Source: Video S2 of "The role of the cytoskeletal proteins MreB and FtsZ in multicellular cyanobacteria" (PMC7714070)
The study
The authors examine two cytoskeletal proteins, the actin-like MreB and the tubulin-like FtsZ, in cyanobacteria that grow as branching (Fischerella muscicola), multiseriate (Chlorogloeopsis fritschii) or linear (Anabaena) chains of cells. They use cell wall labelling, GFP fusions, immunofluorescence, protein interaction tests and FtsZ degradation assays.

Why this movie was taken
It is one of three companion movies, one per cyanobacterial species, in which the GFP-MreB fusion is placed in Escherichia coli as a check on the fusion protein. Here the MreB comes from C. fritschii and is expressed from its own native mreB promoter. The E. coli were grown overnight at 37 °C and viewed live by widefield epifluorescence the next day. Green is GFP-MreB; there is no other marker, and cell outlines are not shown separately. Single panel, 15 frames. The time between frames is not stated. Scale bar 2 µm.

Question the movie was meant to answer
How is C. fritschii GFP-MreB distributed inside E. coli cells, and does that distribution change over time?

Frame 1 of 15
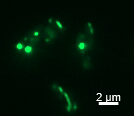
MreB is a bacterial actin: it binds ATP, polymerises into membrane-associated filaments and, in rod-shaped species such as E. coli, guides the enzymes that insert new side-wall peptidoglycan. In those species short MreB filaments travel around the cell circumference, driven by wall synthesis. Here the C. fritschii protein, fused to GFP, is made from its own promoter in E. coli, which also has its own MreB. The test is whether the fusion can assemble away from its cyanobacterial partners, and whether what it builds stays put or moves.

The E. coli cells evidently read the foreign promoter, and most of the visible GFP-MreB is already concentrated into discrete structures over only a faint diffuse pool. It takes two forms. Some is filament-like: a short rod, a thin segmented strand, and a gently curved, interrupted strand nearly 3 µm long, whose longest unbroken stretch is about 2 µm and which probably follows a cell's long side. The rest sits in compact foci: three grouped together, one very bright beside the segmented strand, and several small faint spots, including one set about 0.6 µm to the side of the long strand's end. These foci could be dense polymer clusters, filaments seen end-on, or aggregates of surplus or misfolded fusion, perhaps at poles; without cell outlines, one frame cannot decide. Whether any of these structures moves is also still open.

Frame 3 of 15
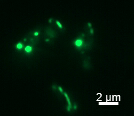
One GFP-MreB body is mobile while the rest of the assemblies stay put. The bright focus beside the segmented strand shifts about 0.45 µm over two similar frame steps, staying compact, while the short rod, the long curved strand and the three grouped foci barely move. Stage drift therefore cannot explain it, and if focus and segmented strand share a cell, neither can movement of that whole cell. The body is probably not anchored to the wall, and could be a dense polymer cluster or aggregate jostling through the cytoplasm. Two steps cannot separate diffusion from directed transport, and the unknown frame interval gives no speed.

The focus also looks larger and more haloed from the first step on. A change of depth is more likely than protein recruitment that quick, but its saturated core hides whether it moved into or out of focus. The two segments of the neighbouring strand part a little: the one nearer the focus shifts by about 0.1 µm and the signal between them falls. That is near the resolution limit, so subunit loss between them or a slight focus change could also explain it. The long strand's stability fits attachment to the membrane, though that remains a guess.

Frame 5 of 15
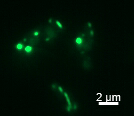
The mobile GFP-MreB body keeps moving but more slowly, covering about 0.2 µm over these two frame steps, most of it in the first, against 0.4–0.5 µm before. Such uneven steps suit loose jostling in the cytoplasm better than a steady motor-like run, though they do not prove it. The body also looks smaller again, which favours a change of depth over real protein recruitment as the reason it swelled earlier.

The neighbouring strand now shows some rearrangement of its own. Its patch nearer the focus shifts roughly 0.15–0.2 µm, mostly in the second step, while its partner stays still, so the gap widens. The patch moves opposite to the focus, which rules out drift. It may be sliding along the membrane, or losing subunits at one end and gaining them at the other; subunit loss between two fixed patches alone now explains less. The short rod, long strand and three grouped foci hold their places, so mobility remains local.

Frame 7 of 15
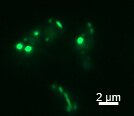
The mobile GFP-MreB body now reverses direction, which is what random jostling within a confined space would produce and what a steady motor-like run would not. It steps about 0.2 µm away from the strand, then nearly 0.3 µm back, ending only about 0.15 µm from where it began. Its slightly elongated profile also changes orientation, so the body may be tumbling. A tether that lets it swing about a point is still possible.

The strand's mobile patch reverses too: it stays put at first, then slips about 0.2 µm back toward its stationary partner, undoing most of the earlier widening. A short filament shifting back and forth, perhaps loosely held at the membrane, fits this better than continued one-way growth or treadmilling. The rod, the long strand and the three grouped foci keep their positions. Slight dimming of the long strand is as likely bleaching as loss of subunits.

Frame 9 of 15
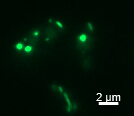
The two strand patches close up into one short, continuous GFP-MreB filament. In the first step the patch nearer the mobile body slips back against its stationary partner; the joined filament, about 0.9 µm long, then holds through the second. Its free end has retracted roughly 0.3 µm and its total signal does not fall, so sliding explains the closure better than growth into the gap or loss of one piece. Actin-like filaments can join end to end, but two pieces merely abutting or overlapping below the resolution limit would look the same.

The mobile body moves about 0.4 µm toward the strand, in steps of roughly 0.15 then 0.25 µm. Counting the return just before, that makes three steps in broadly the same direction, which slightly weakens the case for pure random jostling, though chance easily produces such runs. A faint neighbouring spot disappears into the body's glare, so it may be hidden rather than absorbed.

A second, much fainter body is mobile too: the small spot beside the two brightest grouped foci hops about 0.13 µm away from the nearer one and straight back. The rod, long strand and grouped foci stay put.

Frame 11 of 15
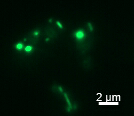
The mobile GFP-MreB body extends its run to a fourth step, then turns sharply. It travels about 0.35 µm toward the level of the filament, then roughly 0.25 µm sideways, leaving it no closer to the filament than before. A turn near a right angle fits random motion, or deflection at the cell's edge: the faint diffuse GFP-MreB probably marks the cell body, and the mobile body now sits at its margin, opposite the filament. It again looks larger, rounder and more haloed while moving, as expected if it also changes depth; rapid protein recruitment remains less likely.

The long strand keeps its shape and place, including the end where a separate spot has lain alongside since the start. That spot, the faint one off the strand's other end and the third grouped focus all go on softening where they are. Their broadening without clear sideways movement suggests a slow change of depth or focus, on top of bleaching, rather than rearranging filaments. The rod and the two brightest foci hold their places, and the recently closed filament remains continuous though slightly dimmer.

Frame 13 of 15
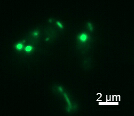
The mobile GFP-MreB body turns back from the cell margin into the faint diffuse pool that probably marks the cytoplasm. It moves about 0.13 µm across, then 0.35 µm diagonally inward, and ends scarcely nearer the filament. A particle jostling within a confined space and rebounding from its edge would do this; a fixed track or sustained attraction to the filament is now less likely. The body looks smaller and less haloed again, so its earlier swelling was probably a change of depth.

The small spot beside the two brightest grouped foci moves again, creeping about 0.2 µm toward one of them in two similar steps. Those two foci hold still, so this is not drift. The third grouped focus stays in place but keeps broadening as its peak fades, as a focus sinking out of the focal plane would.

The short filament beside the mobile body is dimmer and uneven, hinting at two parts again, which would favour abutting pieces over true joining. The short rod and long strand keep their positions. The general dimming, shared by the diffuse pools, probably reflects bleaching more than disassembly.

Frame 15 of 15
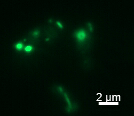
The mobile GFP-MreB body leaves the focal plane, supporting the view that it moves in depth as well as sideways. It shifts about 0.1 µm, then 0.2 µm, back toward the cell margin, and in the second step spreads into a dimmer disc with a dark centre. A compact body defocuses this way. A hollow shell is possible, but its sudden appearance argues against it, and a small spot in the cell with the short rod stays sharp, so the whole field has not abruptly lost focus. The body's earlier swellings may likewise have been moves out of focus.

The small spot beside the two brightest grouped foci moves about 0.15 µm away from them, then stops, so its earlier approach was not sustained attraction. The third grouped focus continues its gradual blur: its peak drops while its summed signal does not, which points to defocus rather than loss of protein. The rod and long strand hold position, a little softer. C. fritschii GFP-MreB thus forms mostly stationary filaments and foci here, plus a few wandering bodies; nothing shows the coordinated circumferential motion of wall-synthesising MreB, though the unknown frame interval leaves slow movement possible.

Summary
*E. coli* evidently transcribes the *C. fritschii* mreB promoter, and most of the visible GFP-MreB gathers into filament-like strands and compact foci over a faint diffuse pool. MreB is an actin-like ATPase, so the strands are probably polymer; the foci could be dense polymer or aggregate. The short rod, the long strand and the two brightest grouped foci stay in place throughout, within about 0.1 µm. One bright body wanders: it makes large moves by frame 3, slows by frame 5, reverses by frame 7, runs toward the short filament until about frame 10, then turns. By frame 15 it has defocused into a ring, about 1.1 µm from where it began. A much fainter spot beside the two brightest foci also shifts by 0.1–0.2 µm, back and forth. The short filament's two patches separate by frame 5, close up by frame 8 and look uneven again by frames 13–15. Several spots, including the third grouped focus, blur gradually where they are, which suggests a change of depth or focus. Confined jostling explains the bright body's path better than steady transport; aggregates of misfolded protein in *E. coli* are known to diffuse passively within confined regions (PMC3636022). Overall dimming, shared by the diffuse pools, fits bleaching better than disassembly. No frame interval is given, so rates cannot be calculated.

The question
The movie answers this partly. GFP-MreB is unevenly distributed, as short filaments, an interrupted strand nearly 3 µm long, and foci (clear from frame 1). The overall pattern persists to frame 15, but it changes locally: the bright body moves (frames 1–15), the short filament's patches separate and close (frames 3–8), and a faint spot moves (clearest in frames 7–9 and 11–14). Nothing resembles coordinated circumferential movement, which in other bacteria depends on active wall synthesis (PMC5854468). These cells grew overnight and may have been making little wall, so its absence does not show that the fusion is defective. Without cell outlines, "along the wall" and "at the pole" remain guesses, and without a frame interval slow movement cannot be excluded. The movie also cannot tell whether native *E. coli* MreB shares these structures, or whether the fusion is functional.

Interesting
1. The wandering body becomes a dark-centred ring by frame 15. Defocus of a compact body is most likely (fairly confident); a hollow assembly is possible. A z-stack would separate these. Colocalisation with the inclusion-body marker IbpA, or testing a polymerisation-deficient MreB, would help tell aggregate from polymer.

2. The short filament's patches part, close and perhaps part again, without losing total signal as they close, which suggests sliding pieces that abut without fusing (moderate to low confidence, because the structure dims and sits near the resolution limit). TIRF or super-resolution imaging, with photobleaching of one patch, would show whether the pieces slide, join or exchange subunits. A22, if it acts on this MreB, would test whether polymer is needed.

3. The third grouped focus blurs steadily from about frame 6: its peak falls by more than half and it widens by about 70%, yet its summed signal drops no more than the general fading. It has probably changed depth relative to the focal plane rather than lost protein (fairly confident). The spot beside the long strand's end blurs too, so slow focus drift may contribute; the two brightest foci are saturated and cannot test this. Fast z-stacks with integrated intensity and a membrane dye would distinguish these.

